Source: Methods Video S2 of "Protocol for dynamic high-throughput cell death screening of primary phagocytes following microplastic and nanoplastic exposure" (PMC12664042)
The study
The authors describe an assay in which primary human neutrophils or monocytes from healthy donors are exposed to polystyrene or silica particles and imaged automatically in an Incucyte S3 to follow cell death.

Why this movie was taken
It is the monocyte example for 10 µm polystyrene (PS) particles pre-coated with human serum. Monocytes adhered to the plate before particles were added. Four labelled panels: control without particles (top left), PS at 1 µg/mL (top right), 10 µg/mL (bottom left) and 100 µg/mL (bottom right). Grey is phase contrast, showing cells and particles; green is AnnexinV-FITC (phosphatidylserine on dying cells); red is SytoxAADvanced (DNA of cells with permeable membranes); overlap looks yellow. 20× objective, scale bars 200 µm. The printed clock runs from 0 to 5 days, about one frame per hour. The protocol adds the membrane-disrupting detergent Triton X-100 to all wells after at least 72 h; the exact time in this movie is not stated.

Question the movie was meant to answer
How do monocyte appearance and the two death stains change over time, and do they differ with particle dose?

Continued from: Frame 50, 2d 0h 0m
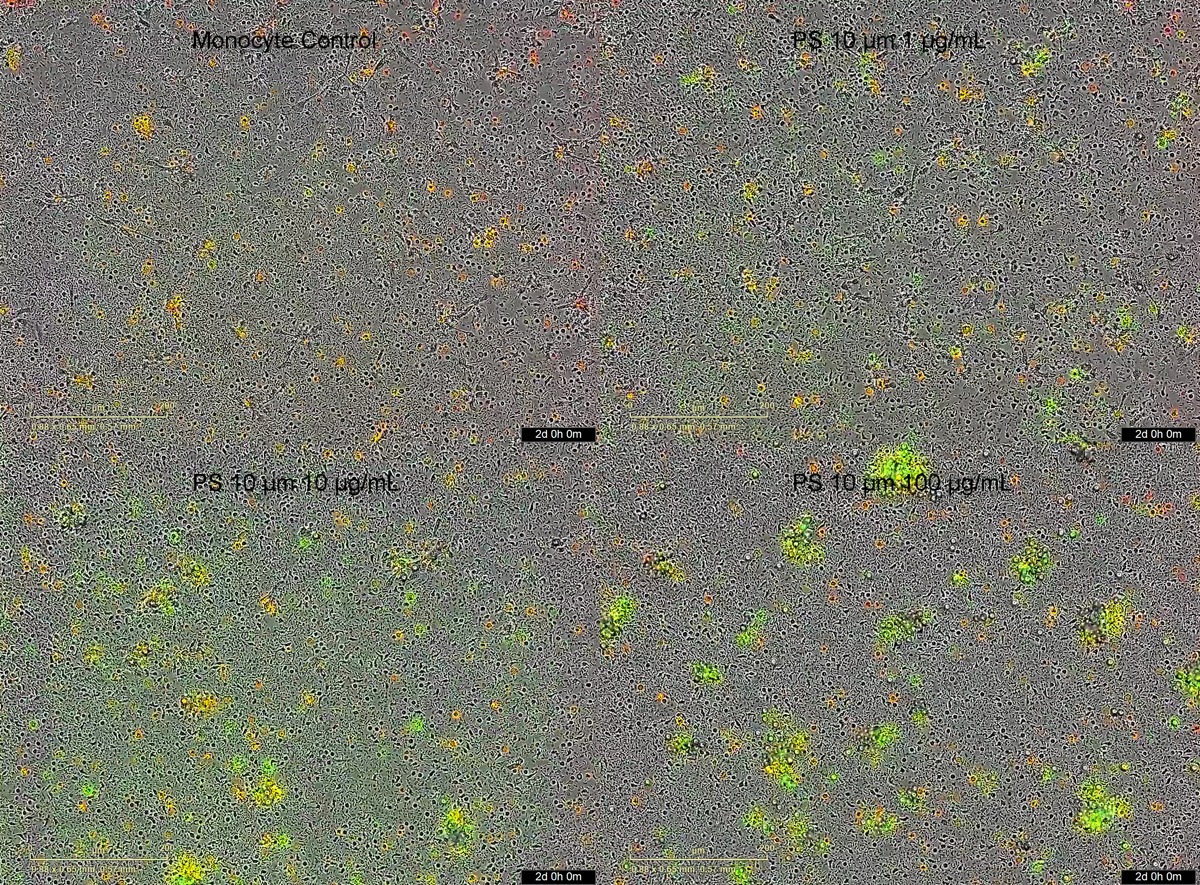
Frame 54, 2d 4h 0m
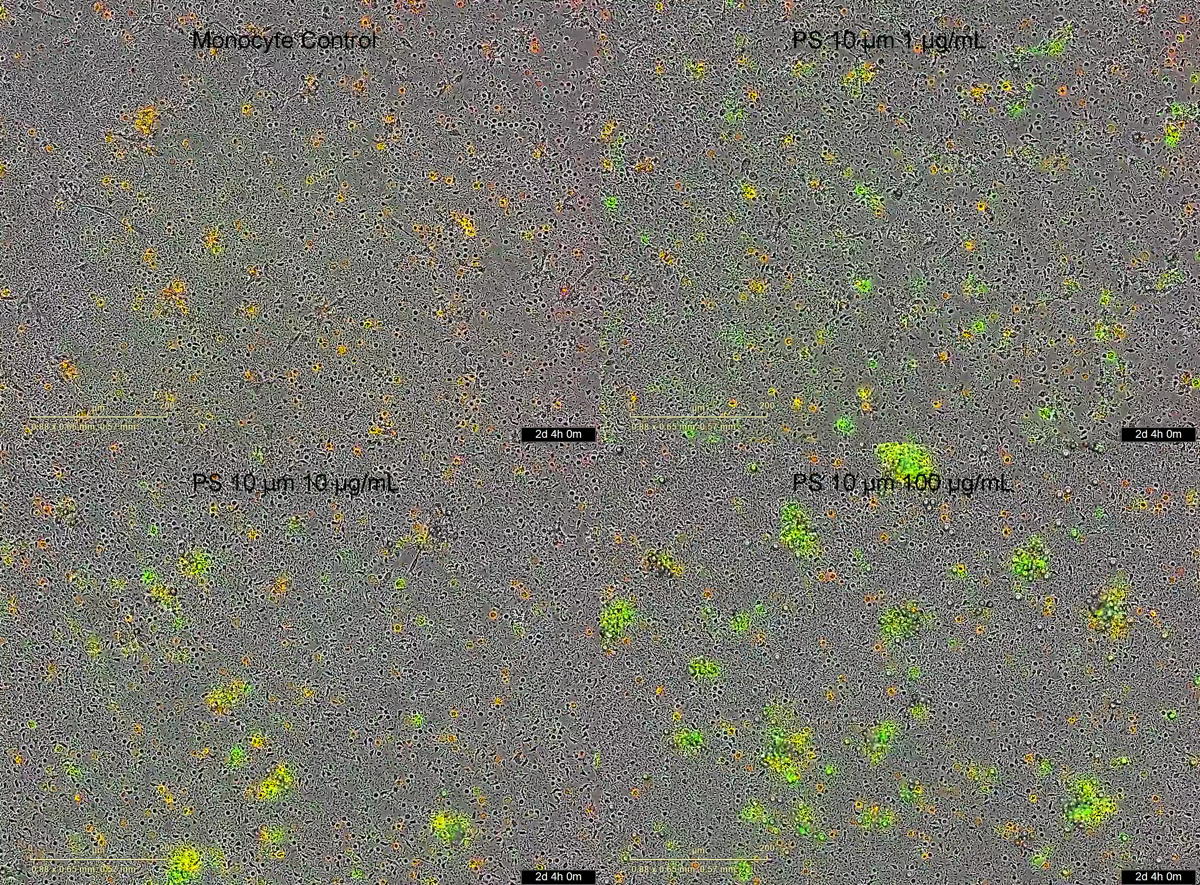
Monocytes at 1 µg/mL are re-forming small death clusters, now as compact knots in several parts of the well. Some bind AnnexinV with little Sytox, although many still carry both. Newly apoptotic cells with intact membranes would fit, but so would the few-µm grains: patches of ground around the knots are becoming bare, and grain-rich ground now carries more AnnexinV than grain-poor ground. Anucleate fragments cannot take Sytox, and procoagulant platelets are known to expose phosphatidylserine (PMC8417220), so living cells may be heaping such material. Few beads are visible in the knots.

The control also gathers a few groups, but they are double-stained. At 100 µg/mL the AnnexinV-only share of clump stain reaches about 40%, so this change is not confined to low dose.

At 10 µg/mL, the mid-well clump shifts roughly 40 µm and, by 52 h, has apparently taken in a small stained group beside it. Around the upper bead chain, long thin cells radiate outward from about 50 h; beads then gather on one side while the stained part thins. These spindle-shaped cells are plausible haulers, though pulling itself is not visible. The well-wide AnnexinV haze disappears within an hour, confirming it was not mass death. At 100 µg/mL, clumps largely keep their places.

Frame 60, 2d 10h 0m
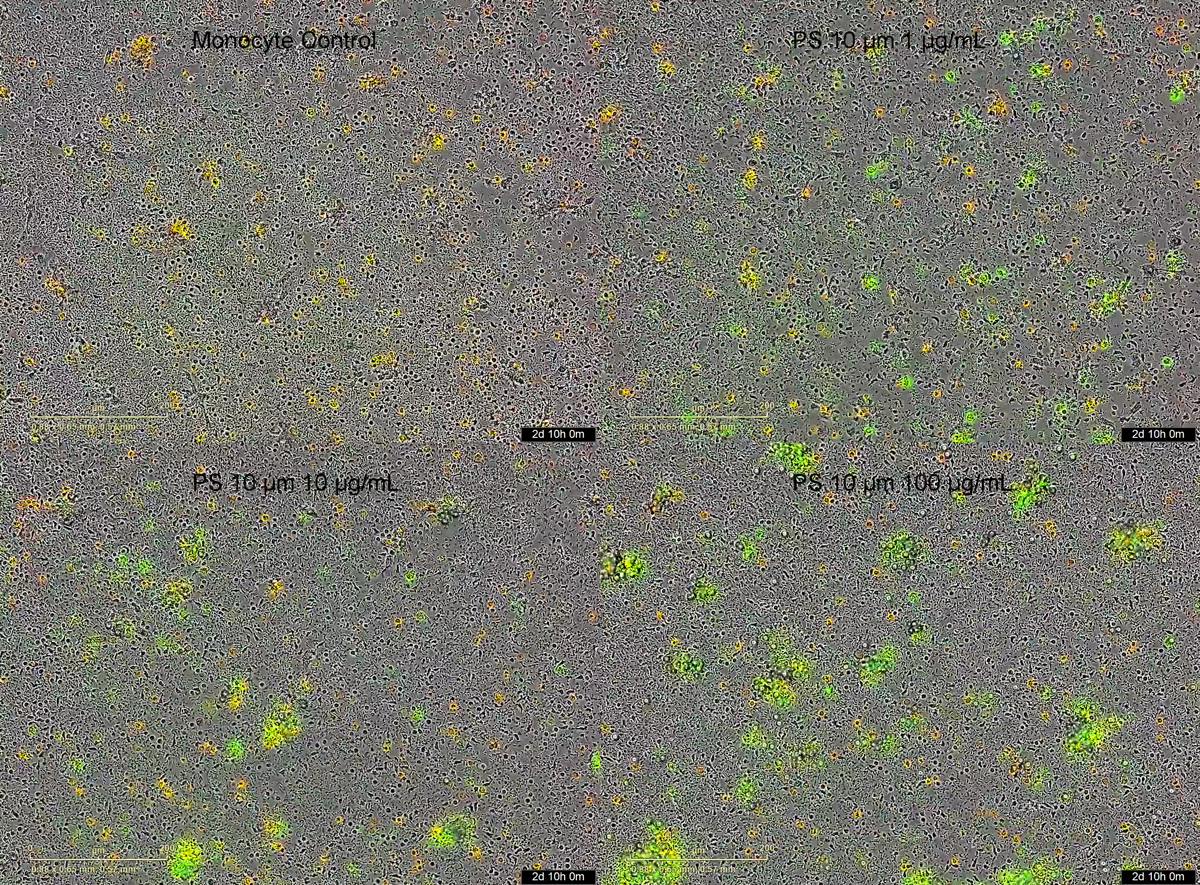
Bead clumps at 100 µg/mL are reshaping in place, so local pulling continues although long-range gathering has largely ended. The mass near one side edge changes from upright to broad while moving about 30 µm sideways, and the lower-middle mass resolves into an AnnexinV-rich part and a more double-stained part. Others bare their beads. The control and 100 µg/mL fields both jump about 100 µm between 57 and 58 h, so the large mass now at the lower border was probably out of view rather than newly formed.

At 10 µg/mL, which shifts much less, a double-stained clump travels about 80 µm within an hour near 55 h, past small groups that stay put. Hauling or drift of a loosened clump could explain this. A neighbouring mass shrinks.

The AnnexinV-only share of clump stain is rising at every bead dose, to about 45% at 100 µg/mL and 30% at 1 and 10 µg/mL, but is nearly zero in the control's small groups. Fresh apoptotic cells, gathered anucleate grains, or corpses whose DNA has degraded could each produce it; Sytox also dims plate-wide, which would exaggerate but not create the difference. Most cells everywhere remain unstained.

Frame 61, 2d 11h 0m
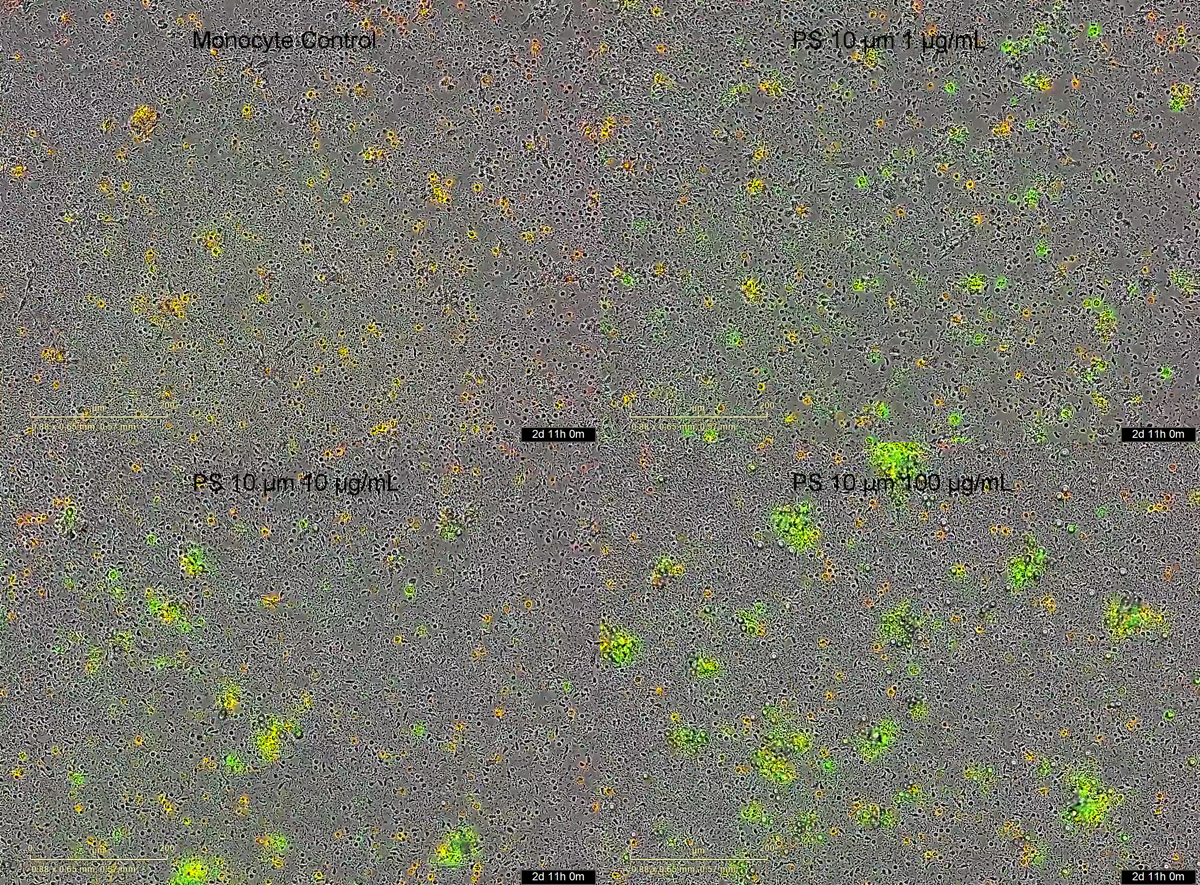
Bead clumps at 100 µg/mL are holding together with only local reshaping. The whole field moves about 100 µm within the hour, as the control does, while neighbouring clumps keep nearly the same spacing, so this is a framing shift and not hauling. It roughly reverses the 57-58 h jump: masses at the lower border leave view, and the large AnnexinV-rich mass at the upper border re-enters rather than forming anew. This supports the earlier reading.

One real change is compaction. An upright clump in the upper part of that well draws in to a rounder body with beads along its margin, consistent with living cells contracting around it, though pulling is not visible.

In the control, a compact double-stained group mid-field loosens while one higher up tightens, so bead-free clustering remains unstable. At 1 µg/mL, the knots persist as a mixture, about a third of their stained area carrying AnnexinV alone. At 10 µg/mL, clumps largely keep their arrangement. Most cells remain unstained at every dose, so no well-wide death has begun.

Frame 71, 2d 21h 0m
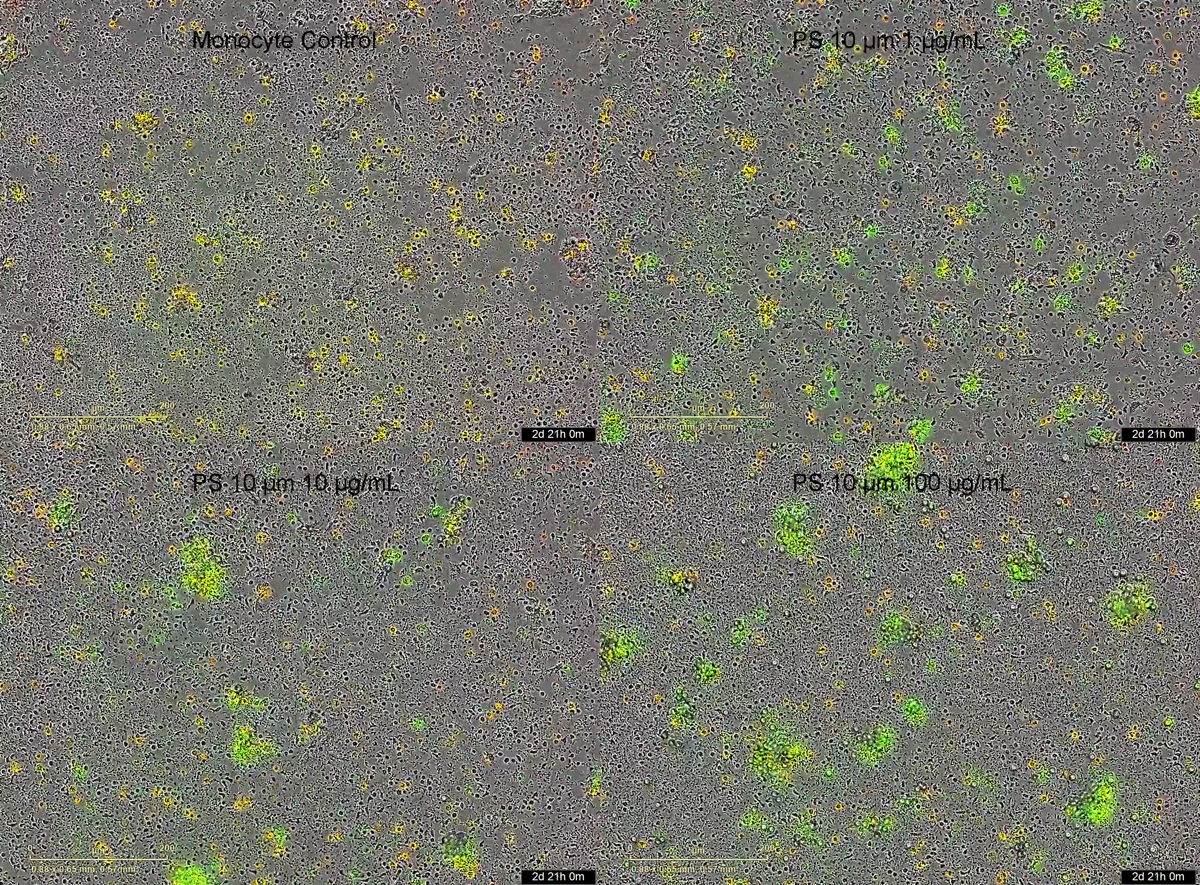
Monocytes at 10 µg/mL are gathering dying cells and probably beads into a larger clump, so long-range assembly continues there after slowing at 100 µg/mL. Loose stained groups tighten by 62 h, then travel roughly 100 µm and join a neighbouring clump by about 66-67 h. That mass rounds up and meets the clump above it by 69 h. This stepwise convergence favours traction by unstained living cells over passive settling; growing AnnexinV signal suggests phosphatidylserine-exposing material is also being added. Below, another mass takes in a stained neighbour, moves away, then partly returns without joining the group above, so opposing pulls probably compete.

At 1 µg/mL, living cells are sweeping the carpet of few-µm grains into heaps and leaving bare ground, the kind of tidying expected of macrophages. The AnnexinV-rich knots enlarge over the same hours, so they may hold swept fragments as well as dying cells.

At 100 µg/mL, clumps mostly keep their places, some tightening while others expose beads. In the control, movement from hour to hour is slowing and double-stained single cells rise from about a sixth to a quarter of the round cells, so ageing is now a substantial source of death. Most cells elsewhere stay unstained, with no sign of detergent lysis.

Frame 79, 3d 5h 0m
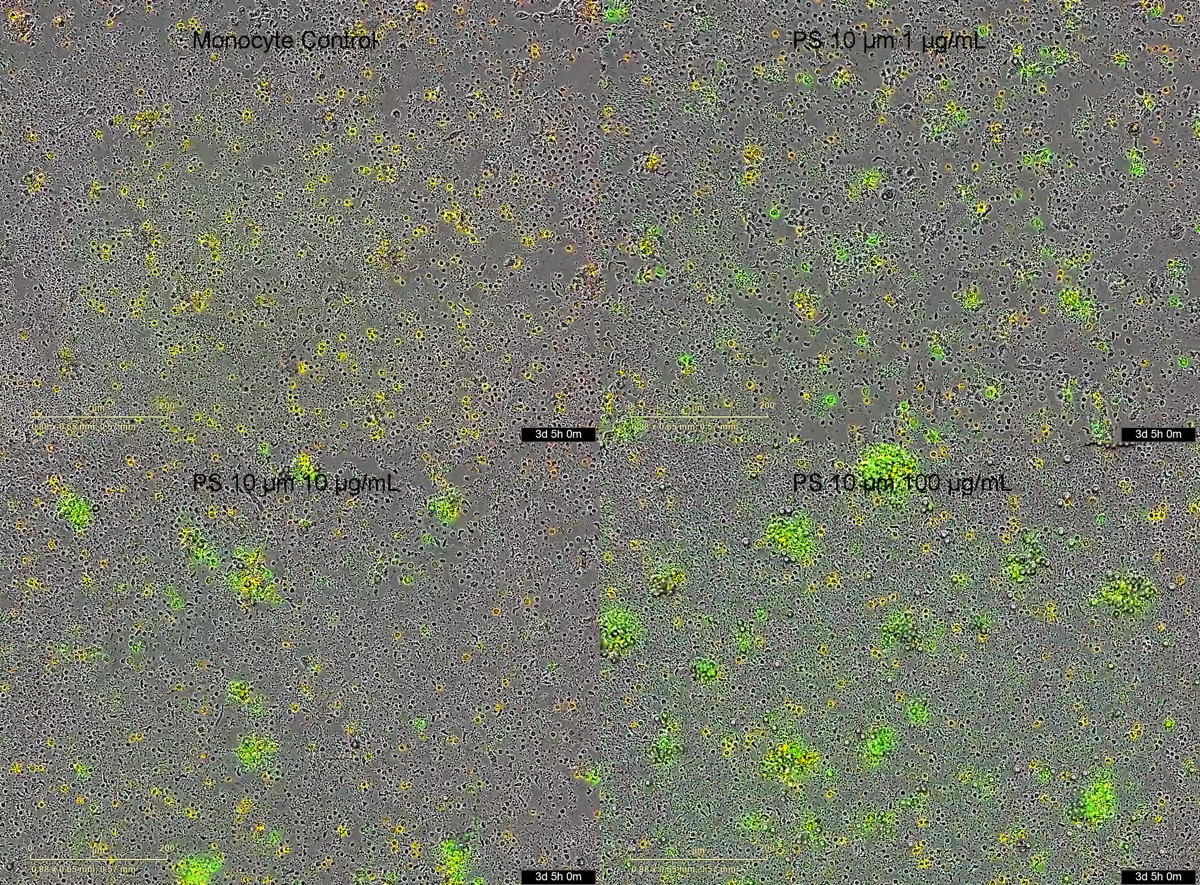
Death clusters at low dose are joining through the same stretch-then-tighten sequence seen earlier around beads. At 1 µg/mL, loose stained cells form an oblique strand by 73-74 h, which shortens into a compact, partly double-stained knot by 77 h, while several older knots loosen. Unstained living cells probably draw it in; they also keep heaping the grain carpet, and the heaps now carry about twice the AnnexinV of the bared ground.

At 10 µg/mL, the large clump splits by 72 h into a small AnnexinV-rich group and a more mixed body that stay apart, so assembly there is reversible. Near the upper border, a stained group appears to arrive, touch a clump at 73 h and move on, covering roughly 300 µm in 5 h, about 1 µm/min. That pace fits monocyte crawling, although drift is possible.

At 100 µg/mL, masses stay put but round up; the upper one absorbs its satellite. The late AnnexinV haze there is probably background. The control now carries scattered double-stained cells at a frequency, about a quarter of round cells, similar to that between clumps in the bead wells, so only the clumps still distinguish bead exposure clearly. Most cells remain unstained past 72 h, so detergent lysis is not evident.

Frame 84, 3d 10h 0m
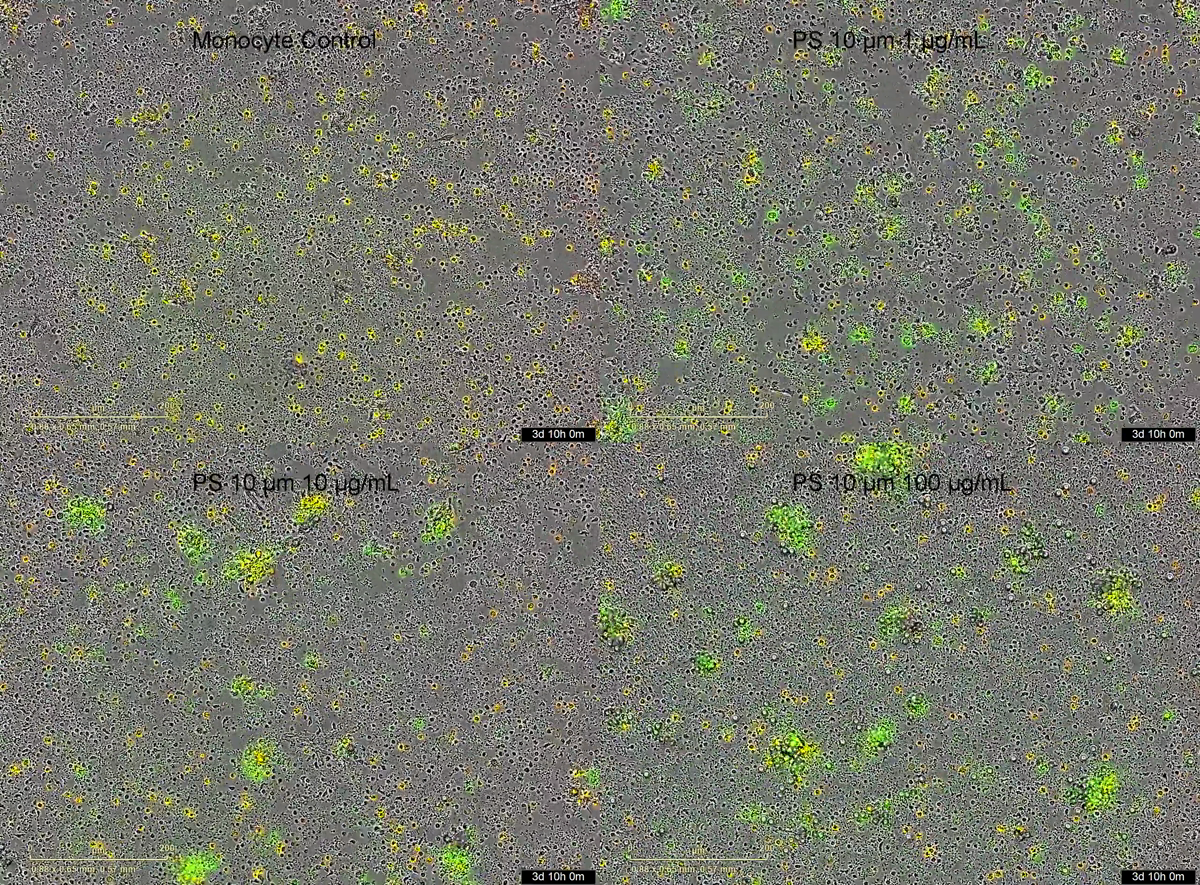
Neighbouring clumps at 10 µg/mL nearly touch and part again, so the split seen by 72 h was not a clean end to contact. The mixed body broadens toward the small AnnexinV-rich group, their stained edges lie within a few µm of each other at 79-80 h, and they separate again by 81 h. The body then tightens into a compact, largely double-stained mass. Contact and failure within about two hours fits living cells pulling against weak attachments.

At 1 µg/mL, a large knot of mixed staining flattens and breaks into pieces by 82 h, leaving a smaller double-stained group nearby. Loss of cells into the surroundings, not just membrane leakage, can therefore change the staining balance of a knot. Cells there still rearrange strongly from hour to hour, whereas the control and 100 µg/mL wells have become much quieter.

At 100 µg/mL, masses stay put, but several lose stained area and expose beads, so dead cells are probably detaching or being cleared; total clump area is now well below its level at 20-41 h. Control death remains mostly scattered and double-stained. Most cells are still unstained, with no sign of detergent lysis.

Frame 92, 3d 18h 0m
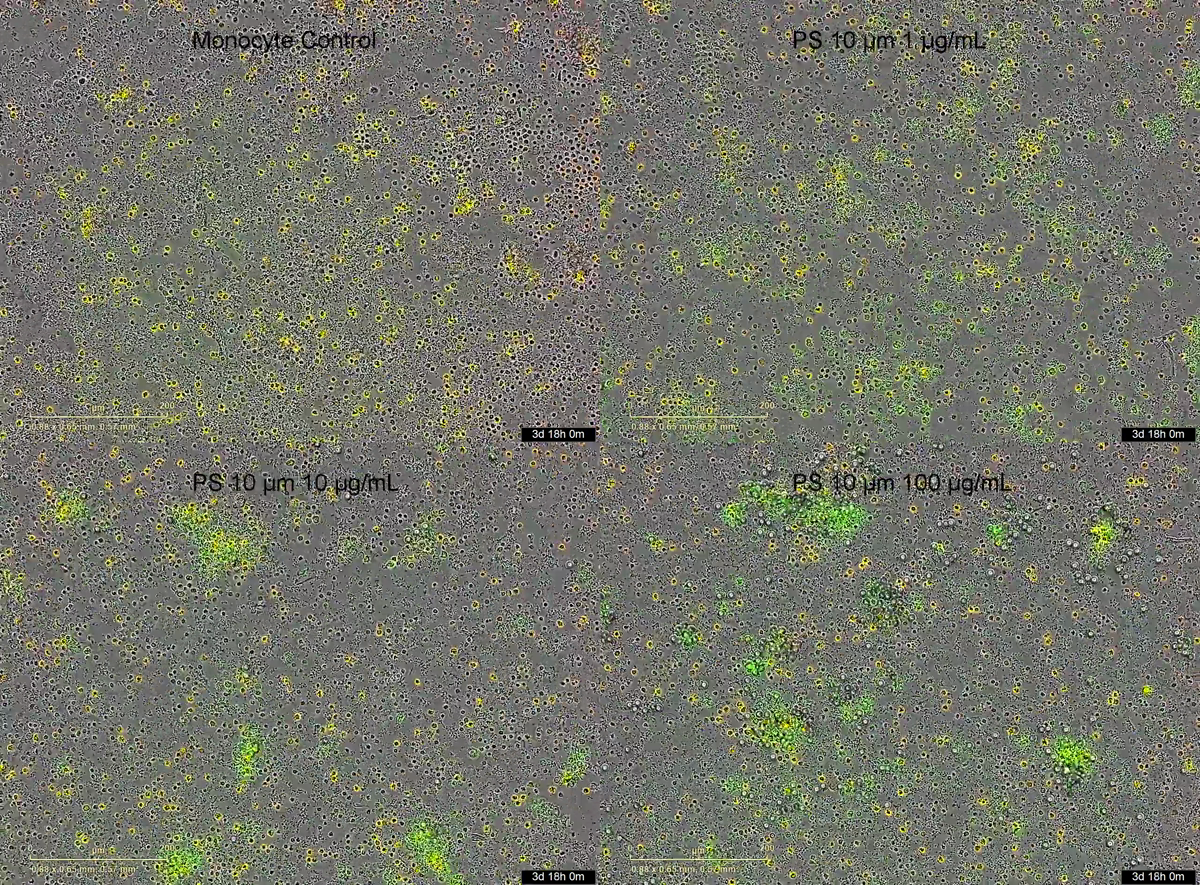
All four wells change together between 89 and 90 h, after several hours in which clumps mostly reshaped locally, so a plate-wide disturbance is more likely than a response to beads. At 1 µg/mL, about 40 stained clumps present at 89 h fall to about 14 within the hour, replaced by loose patches and scattered stained cells, many double-stained. At 10 µg/mL, several clumps become broader and more diffuse. At 100 µg/mL, AnnexinV-rich material spreads into a band near the upper border roughly 200 µm long, with double-stained single cells spilled beside it, while beads lie scattered around other clumps. Control stained cells are also rearranged. Every field returns displaced by about 35-45 µm, which fits the plate having been taken out and replaced.

Added fluid, possibly the Triton step, could have broken weak cell contacts; plate handling alone could do the same. Detergent should also open nearly every membrane to Sytox, yet most cells remain unstained, so lysis is not established; it may be incomplete or only just beginning. Sudden dispersal here should not be read as cell-driven loosening or clearance.

